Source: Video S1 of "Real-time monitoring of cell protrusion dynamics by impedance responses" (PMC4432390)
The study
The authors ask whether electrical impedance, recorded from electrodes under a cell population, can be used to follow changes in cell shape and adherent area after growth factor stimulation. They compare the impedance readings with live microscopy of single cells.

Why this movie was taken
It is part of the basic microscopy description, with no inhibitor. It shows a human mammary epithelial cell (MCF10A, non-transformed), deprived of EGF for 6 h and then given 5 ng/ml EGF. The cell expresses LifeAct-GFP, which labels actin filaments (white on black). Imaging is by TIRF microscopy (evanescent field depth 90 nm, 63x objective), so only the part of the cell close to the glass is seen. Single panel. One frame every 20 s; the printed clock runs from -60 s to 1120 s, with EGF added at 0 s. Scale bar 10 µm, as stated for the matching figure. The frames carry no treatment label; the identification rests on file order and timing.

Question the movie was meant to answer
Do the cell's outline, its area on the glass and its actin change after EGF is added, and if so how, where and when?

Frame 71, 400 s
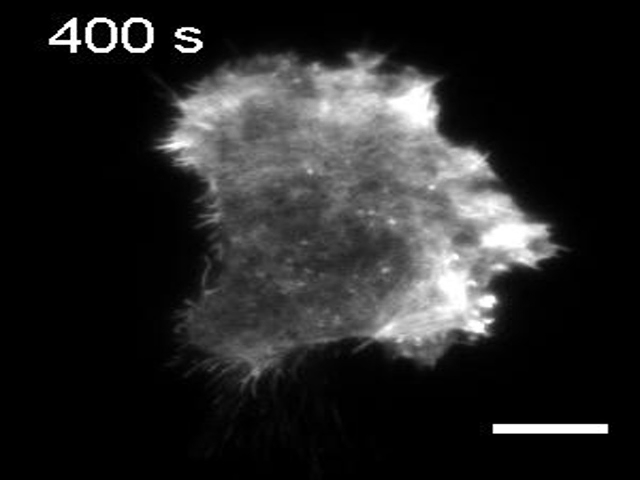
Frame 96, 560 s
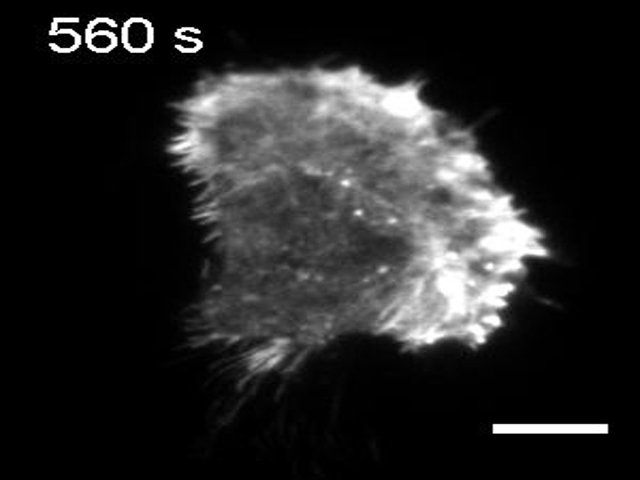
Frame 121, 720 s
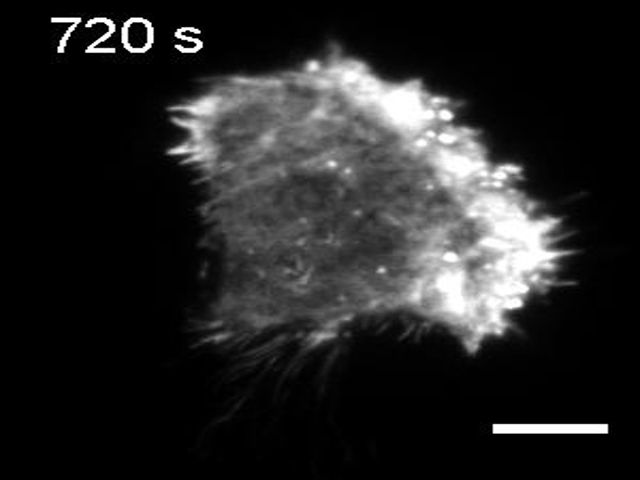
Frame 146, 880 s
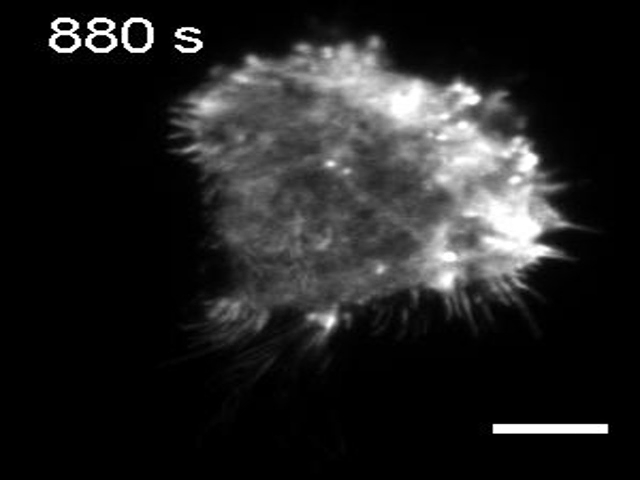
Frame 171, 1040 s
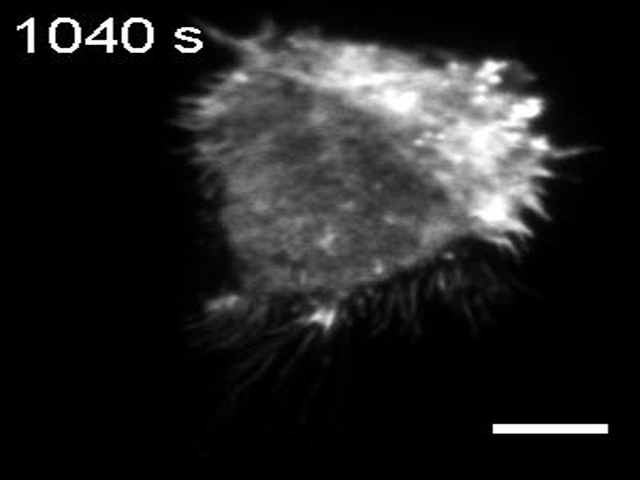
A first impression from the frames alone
One round LifeAct punctum appears to persist for at least 13 min at almost the same place. Seen: in the close-ups a compact punctum occurs at nearly the same position in the sampled frames from 320 s to 1120 s, and a similar spot may be present at 240 s. Its apparent drift is below about 1 µm while the margin withdraws almost to it. Another on the lower-lobe side is followed from about 540 s to about 1000 s and dims once outside the cell. The notes called some puncta long-lived, but not on this scale. Known: ordinary clathrin pits usually finish in a minute or two, and adhesions under tension often elongate, whereas flat clathrin lattices and podosome-like or invadopodium-precursor structures can be compact and last longer; EGF can promote flat lattices and, in carcinoma cells, invadopodium precursors. Inference: these may be a stable ventral structure outside the usual adhesion cycle, perhaps an EGF receptor signalling platform. LifeAct alone cannot identify it.

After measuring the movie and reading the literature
Long-lived actin spot on an earlier mark
In one breast cell, a tiny round actin spot stayed almost fixed to the glass for over 14 minutes, at a place where a faint glowing mark lay outside the cell before growth factor was added; most such marks did not become spots.

The claim rests on one spot in one cell, and the test of its most interesting part mostly came out against it: of eight glowing marks on the glass that this cell overran, one became a lasting actin spot, and of 34 in three other movies none did (drift was not corrected in those three).

The first reader was right about the spot. The movie contains 60 real images. In every one from 260 s to the end, and by eye from 160-180 s, a round LifeAct spot 0.4-0.8 µm wide sits under the rear half of the cell. It shifts 0.85 µm; the retraction trail on the glass explains roughly 6-7 of the 9.6 pixels, so it is nearly, not perfectly, fixed. The margin comes from 7 µm to 0.7 µm away but never passes it. The spot brightens about 1.8-fold to 600-800 s and then dips. It is not clipped.

A second spot in the lower lobe lasts from 280 to 1080 s. Once the margin withdraws past it, it fades in about 100 s, which argues against debris for that spot only. It arose on a dark site.

The first spot did not. Before EGF a faint mark lay just outside the cell. After a 10-pixel stage jump at EGF addition it was at (387, 269). The lamellipodium then overran it, and the spot emerged within about one pixel. None of 96 shifted positions around it held a lasting spot. That shows such spots are rare, not that the mark caused this one. A bright ruffle hides the site from 60 to 160 s, and the fit wandered off there, so the link is inferred.

A stable ventral actin structure is therefore seen; its identity and cause are untested. An EGF receptor platform is not supported: the mark precedes EGF, and the comparable spot in the HGF movie is present before HGF. An overrun contact or footprint is my first choice at 40%; a new lattice-like or podosome-like adhesion is close behind. LifeAct alone cannot separate them.

The source paper's text, Figures 1, 2, 4, 5 and 6 and supplement describe only edges, area and impedance. The nearest paper that I opened reports filopodial integrin adhesions that brighten when overrun, then elongate; retraction-fibre integrin can also become focal adhesions. What may be new is only the compact, lasting, non-elongating outcome, seen once.

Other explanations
1. De novo compact ventral adhesion (flat clathrin lattice/reticular adhesion with actin, or podosome-like core), the mark being coincidence: about 33% for P1, and the leading reading for P2. For: round, under 1 µm, long-lived, P2 on dark glass, 7 of 8 marks fail. Against for P1: match within about 1 px.
2. Debris or a bump wrapped by membrane, with actin gathering on it: about 17%. For: there before the cell, nearly fixed. Against: brightness changes; P2 disappears in about 100 s once exposed, but P1 is never exposed, so this is open for P1.
3. Ordinary small focal adhesion under low tension: about 8%. Against: no elongation.
4. EGF receptor platform or EGF-induced invadopodium precursor: about 2%. Against: mark precedes EGF; the HGF spot precedes HGF. If the mark is coincidence, this is only weakly excluded, because no unstimulated movie is available.
5. Imaging artefact: not a hot pixel (moves with the stage jump, if mark and spot are the same, and drifts), not saturation (maximum 221), not repeated frames (60 unique images).

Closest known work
PMC4167701 (opened), the nearest: filopodia shaft β3-integrin adhesions are overrun by the lamellipodium, brighten and mature; when overrun quickly without a pause they disassemble. Same: a contact outside the edge is overrun and then brightens. Different: theirs elongate and widen with stress fibres; here one spot stays compact, actin is the label, the cell is epithelial after EGF. Left as new: only that compact, lasting, non-elongating outcome, n = 1.
PMC10920918 (opened): αVβ5 retraction fibres can become focal adhesions; footprints as spatial memory. Different: C2C12, paxillin-positive product.
PMC5511353 (opened): clathrin plaques with actin; EGF had no effect on plaques. Different: clathrin label.
PMC5708734 (opened): Lifeact clusters on the ventral membrane of NRK cells; no comparable 15 min follow-up in the passages read.
PMC10225744, PMC2731173, PMC7357355 (leptin actin puncta in MCF10A): search openings only.

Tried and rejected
Marks as a general predictor of lasting spots: rejected, 1 of 8 and 0 of 34. Separate short events at one site: rejected for P1 after 260 s (fit in every image). Pure stage drift: explains most, but not about 3 px, of P1's movement. Debris for P2: unlikely, since it is lost after exposure; untested for P1. Automated long tracks: abundant in all six movies, mostly fibres and edge adhesions, so no drug comparison was made; seven round tracks of at least 500 s in the main movie, of which only P1 was followed by eye, besides P2 (just outside the roundness cut). First scale-bar script failed, redone.

